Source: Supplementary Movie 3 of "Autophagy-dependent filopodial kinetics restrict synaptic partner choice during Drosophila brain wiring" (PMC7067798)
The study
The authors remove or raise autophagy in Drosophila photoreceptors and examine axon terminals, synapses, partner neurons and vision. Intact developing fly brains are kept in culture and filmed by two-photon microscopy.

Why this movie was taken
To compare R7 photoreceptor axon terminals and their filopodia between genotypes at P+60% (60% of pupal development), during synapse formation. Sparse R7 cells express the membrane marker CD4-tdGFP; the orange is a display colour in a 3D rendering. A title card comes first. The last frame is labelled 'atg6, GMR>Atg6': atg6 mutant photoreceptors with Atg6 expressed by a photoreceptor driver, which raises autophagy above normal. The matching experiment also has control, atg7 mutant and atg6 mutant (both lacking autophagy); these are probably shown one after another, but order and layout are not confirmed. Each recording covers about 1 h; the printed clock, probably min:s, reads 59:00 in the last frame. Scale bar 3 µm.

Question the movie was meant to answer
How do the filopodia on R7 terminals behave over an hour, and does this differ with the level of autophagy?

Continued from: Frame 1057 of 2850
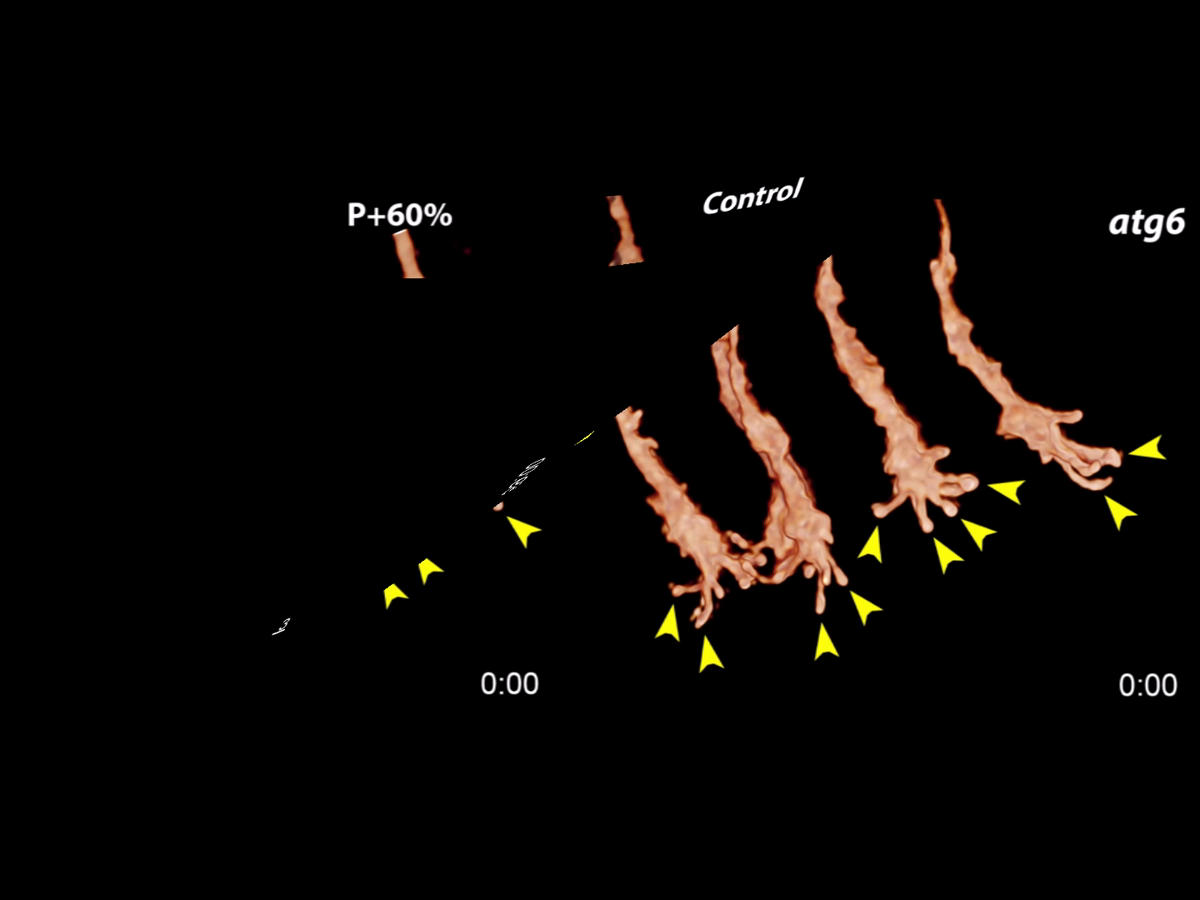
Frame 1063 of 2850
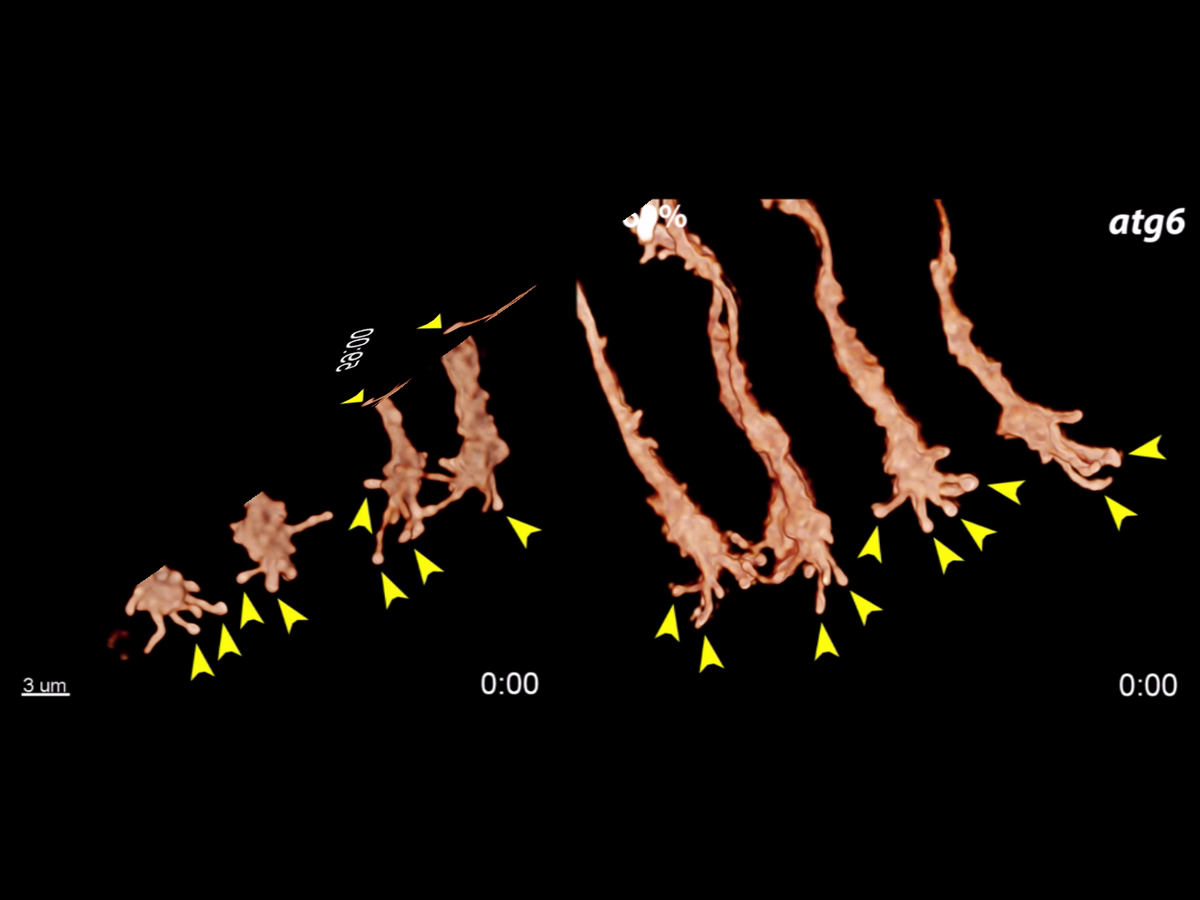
A second set of R7 terminals, at the same developmental stage and also at 0:00, carries several candidate contacts per cell. Of the four coming into view, one fans at least five filopodia from its swelling and has two marked tips, another has two, and a third has three; the fourth has one marked bulb beside other processes. Their genotype is not yet readable, but the experiment's design makes atg7 likely. If so, losing Atg8 attachment would produce the same excess as losing Atg6. Because Atg6 also acts with Vps34 in endosomal traffic, that match would point to autophagy itself.

Thin processes bridge two of these neighbours, so some tips cannot be assigned to one cell. Among the atg6 axons, the grooved shaft separates into two strands higher up, which favours two apposed axons and weakens its count per terminal. No biological time has passed, so persistence remains untested.

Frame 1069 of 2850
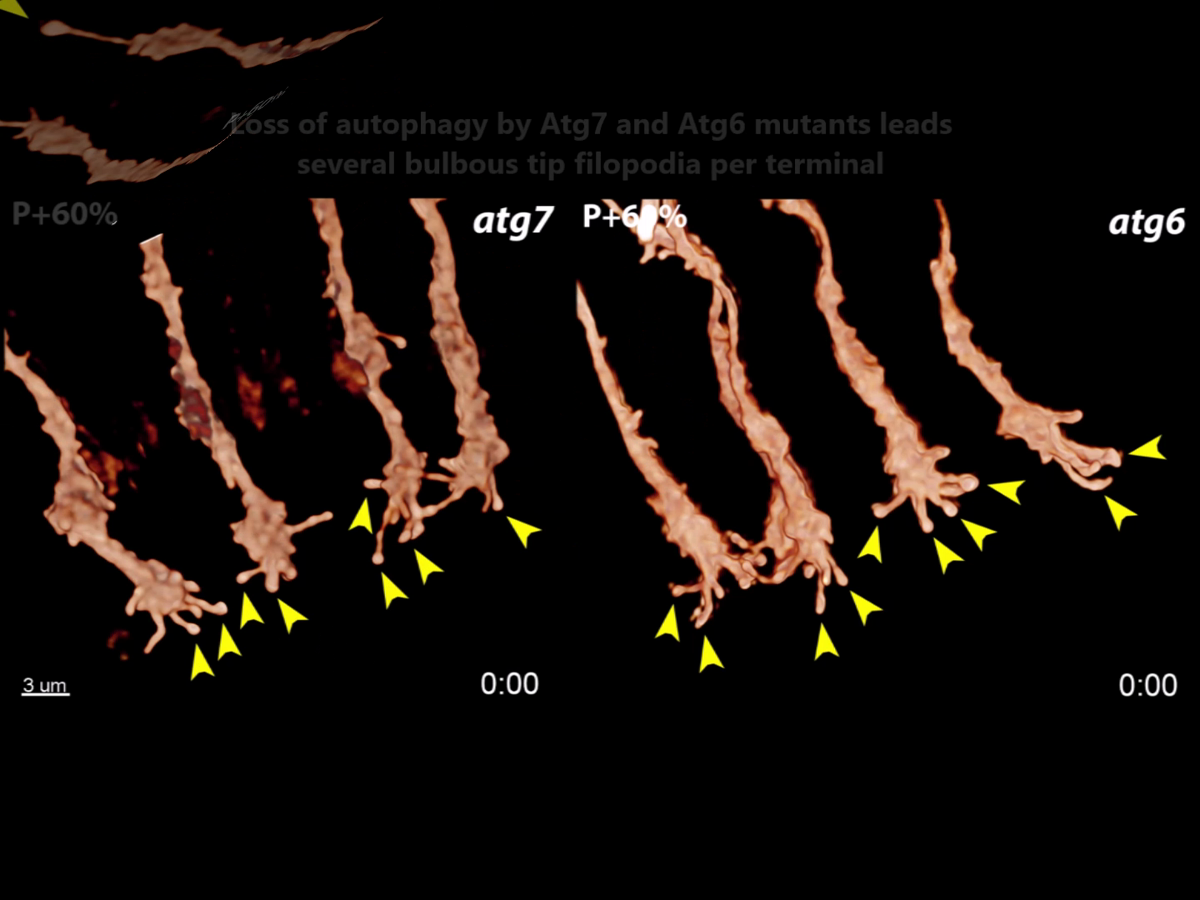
R7 terminals lacking Atg7 show the same excess of candidate contacts as those lacking Atg6; the label now confirms the genotype I had guessed. Atg6 helps generate the lipid signal that starts autophagosomes, while Atg7 activates Atg8 and Atg12 for their conjugation. A shared effect from two separate steps makes a side effect of disturbed endosomal traffic less likely. The match is not uniform, as three atg7 terminals carry two or three marked bulbs but the fourth only one.

The atg7 axons, now visible along their shafts, are continuous and reach similar depths, again arguing against gross degeneration. Two have a second swelling above the terminal, one with a side filopodium, so some protrusive activity lies outside the terminal, as on one control axon. Dim patches near the shafts may be background or weakly labelled cells, and are not evidence of undegraded material. The clock remains at 0:00, so bulb lifetimes are still untested.

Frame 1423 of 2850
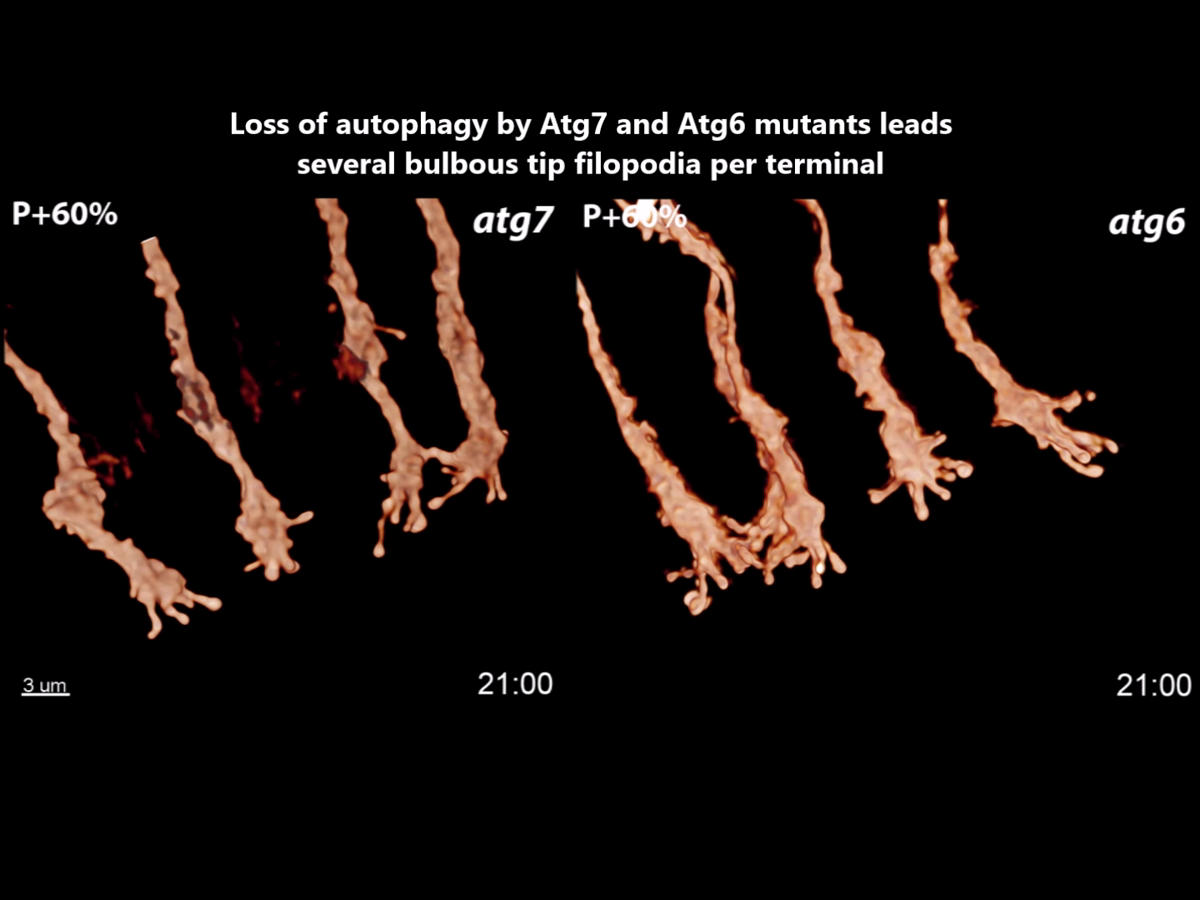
Without autophagy, R7 terminals keep several bulbous filopodia going at once, where each control terminal kept one. The clearest case is the fan-shaped atg6 terminal, whose bulb-tipped fingers stay from 0 to 21 minutes with only modest changes in length and angle; its atg6 neighbour likewise keeps two adjacent long tips. The atg7 terminal that began with one marked bulb also holds a long bulb-tipped filopodium, which stands clear of its neighbour by 3 minutes and stays, so it too carries at least two. This favours shared stabilisation over faster initiation alone: if autophagy normally degrades seeding material, enough may remain here to hold several contacts. Slower actin turnover could also explain it.

Exploration has not frozen, however. One atg7 terminal's thin side filopodium is long at 9 minutes and clearly shorter by 15, and one of its two marked bulbs tapers and shortens. The marked side bulb on the next terminal shrinks to a stub, though that terminal's long downward filopodium persists. From 17 minutes a process bridges this terminal to its neighbour, after a gap of about 0.3 to 0.6 µm since 3 minutes, perhaps through membrane contact or simple overlap. Twenty-one minutes is still shorter than the control bulbs' lifetimes, so the full hour matters.

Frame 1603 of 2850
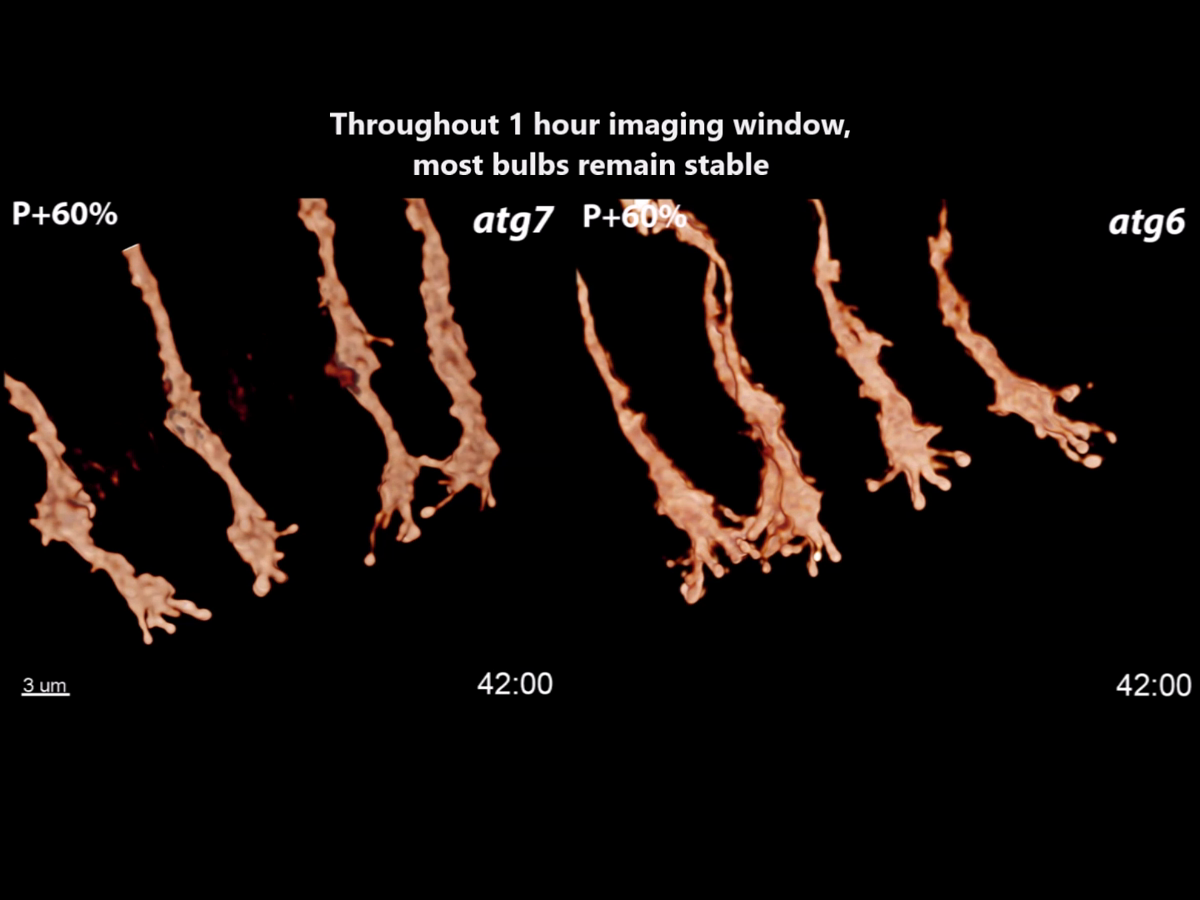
R7 terminals lacking autophagy still sustain several bulbs together at 42 minutes, so their excess includes contacts that are kept, not just started. The fan-shaped atg6 terminal keeps its bulb-tipped fingers throughout this interval. Among the atg7 terminals, one keeps both a bulbous side filopodium and a bulb at its end, and its neighbour keeps its long, bulb-tipped downward process, with only modest changes in length or angle.

Loss is still possible, however. Two atg7 bulbs marked at the start disappear: one dwindles to a stub by about 34 minutes and is gone by 40, and the side stub on the next terminal has flattened away by about 36. Actin turnover is not stalled either, as a short filopodium absent at 25 minutes projects from one atg7 axon's upper swelling by 28, then shrinks to almost nothing by 42. Withdrawals and brief trials alongside lasting bulbs weaken a general slowing of actin as the explanation and fit selective stabilisation, probably by seeding proteins that autophagy would otherwise remove. The bridge between two atg7 terminals persists, making a chance brief crossing less likely, though it could still be sustained overlap. The caption's claim of an hour's stability still needs the final minutes.

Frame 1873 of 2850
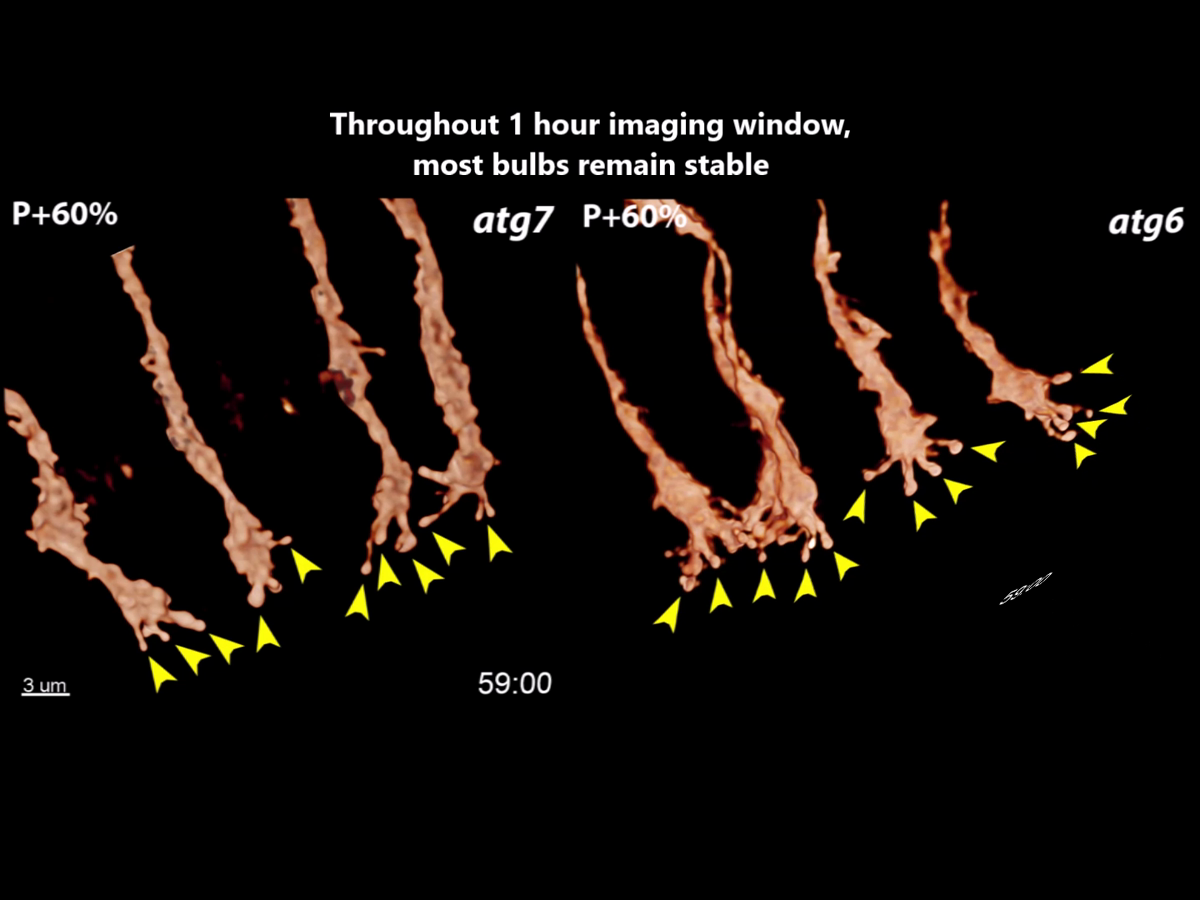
R7 terminals without autophagy finish the hour still supporting several bulbous filopodia each, so excess contacts can coexist as long as a control terminal's single one. The fan-shaped atg6 terminal keeps its main fingers to 59 minutes, four of them marked. Each atg7 terminal ends with two or three marked tips, and the long downward process of one holds with little change in length. The set is not identical to the opening one: two atg7 bulbs marked at 0:00 are gone, while tips unmarked then are marked now. Retention is therefore high but selective. Competition for stabilising material is probably relaxed, as expected if autophagy normally removes seeding proteins, though membrane labelling cannot show those proteins.

The bridge between two atg7 terminals turns out to be dissociable. It holds to about 46 minutes and parts by 50, leaving a blunt side process about 0.3 to 0.5 µm short of its neighbour; the process touches or nearly touches it again from 53 to 58 and is clear at 59. Repeated parting argues against cell fusion and leaves reversible contact or near overlap. "Most bulbs stable" fits what is seen, but the two touching atg6 terminals still cannot be counted per cell.

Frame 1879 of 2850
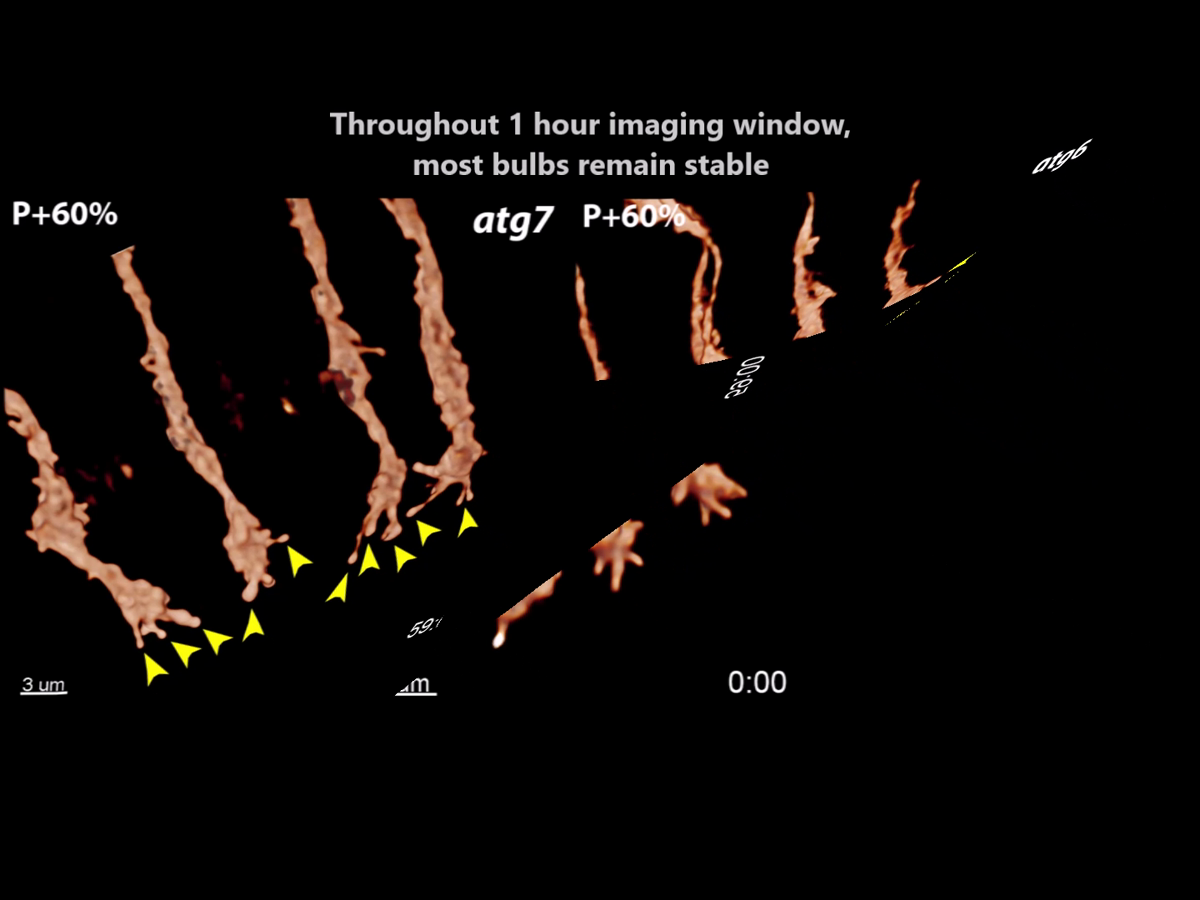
A third group of R7 terminals, probably atg6 photoreceptors with Atg6 driven by GMR, enters at 0:00 bearing mostly short, tapered filopodia, although their genotype is not yet readable. Two of the three exposed ends carry about three to five short fingers, none with a bulb as distinct as those on the atg6 terminals; the third is a narrow process with a rounded tip, which could be a filopodium or the end of the terminal itself. Outgrowth has therefore not been shut down.

If the genotype is right, excess autophagy may remove seeding material before filopodia can mature, leaving exploration but few stabilised contacts. Because Atg6 is restored in the same mutant background, the opposite outcome would also tie the excess bulbs to Atg6 loss. No arrowheads mark these tips so far, but the terminals are only partly exposed, and lifetimes are untested.

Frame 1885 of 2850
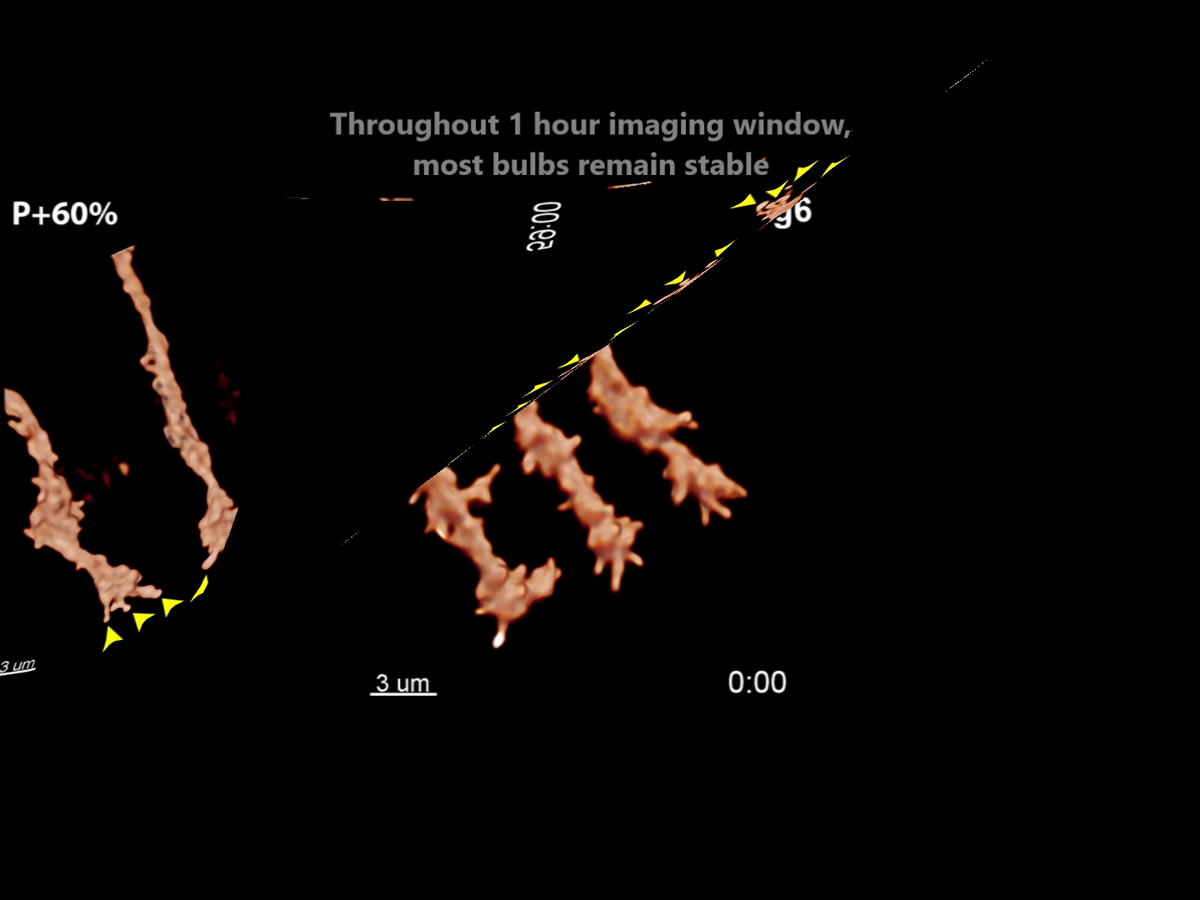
These R7 terminals, probably the raised-autophagy group, still send out many filopodia but hold almost none as a distinct bulb. No biological time has passed, as the clock still reads 0:00, but three axons are now exposed well above their ends, and an incoming label ending in "g6" fits the guessed genotype without confirming it. Short spikes and stubs, mostly about 1 µm or so, stud both the terminals and the swellings higher up, where one axon carries a longer, tapered side branch.

The narrow process I left ambiguous is now clearly a filopodium, since it projects from a wider terminal; its small rounded tip could be a modest bulb. Actin-driven initiation therefore seems intact, which fits excess autophagy acting at stabilisation, perhaps by depleting seeding proteins, rather than by starving the terminal of membrane or growth capacity. Controls had short spikes too, so the missing feature is a long, bulbous filopodium on each terminal. Lifetimes remain untested.

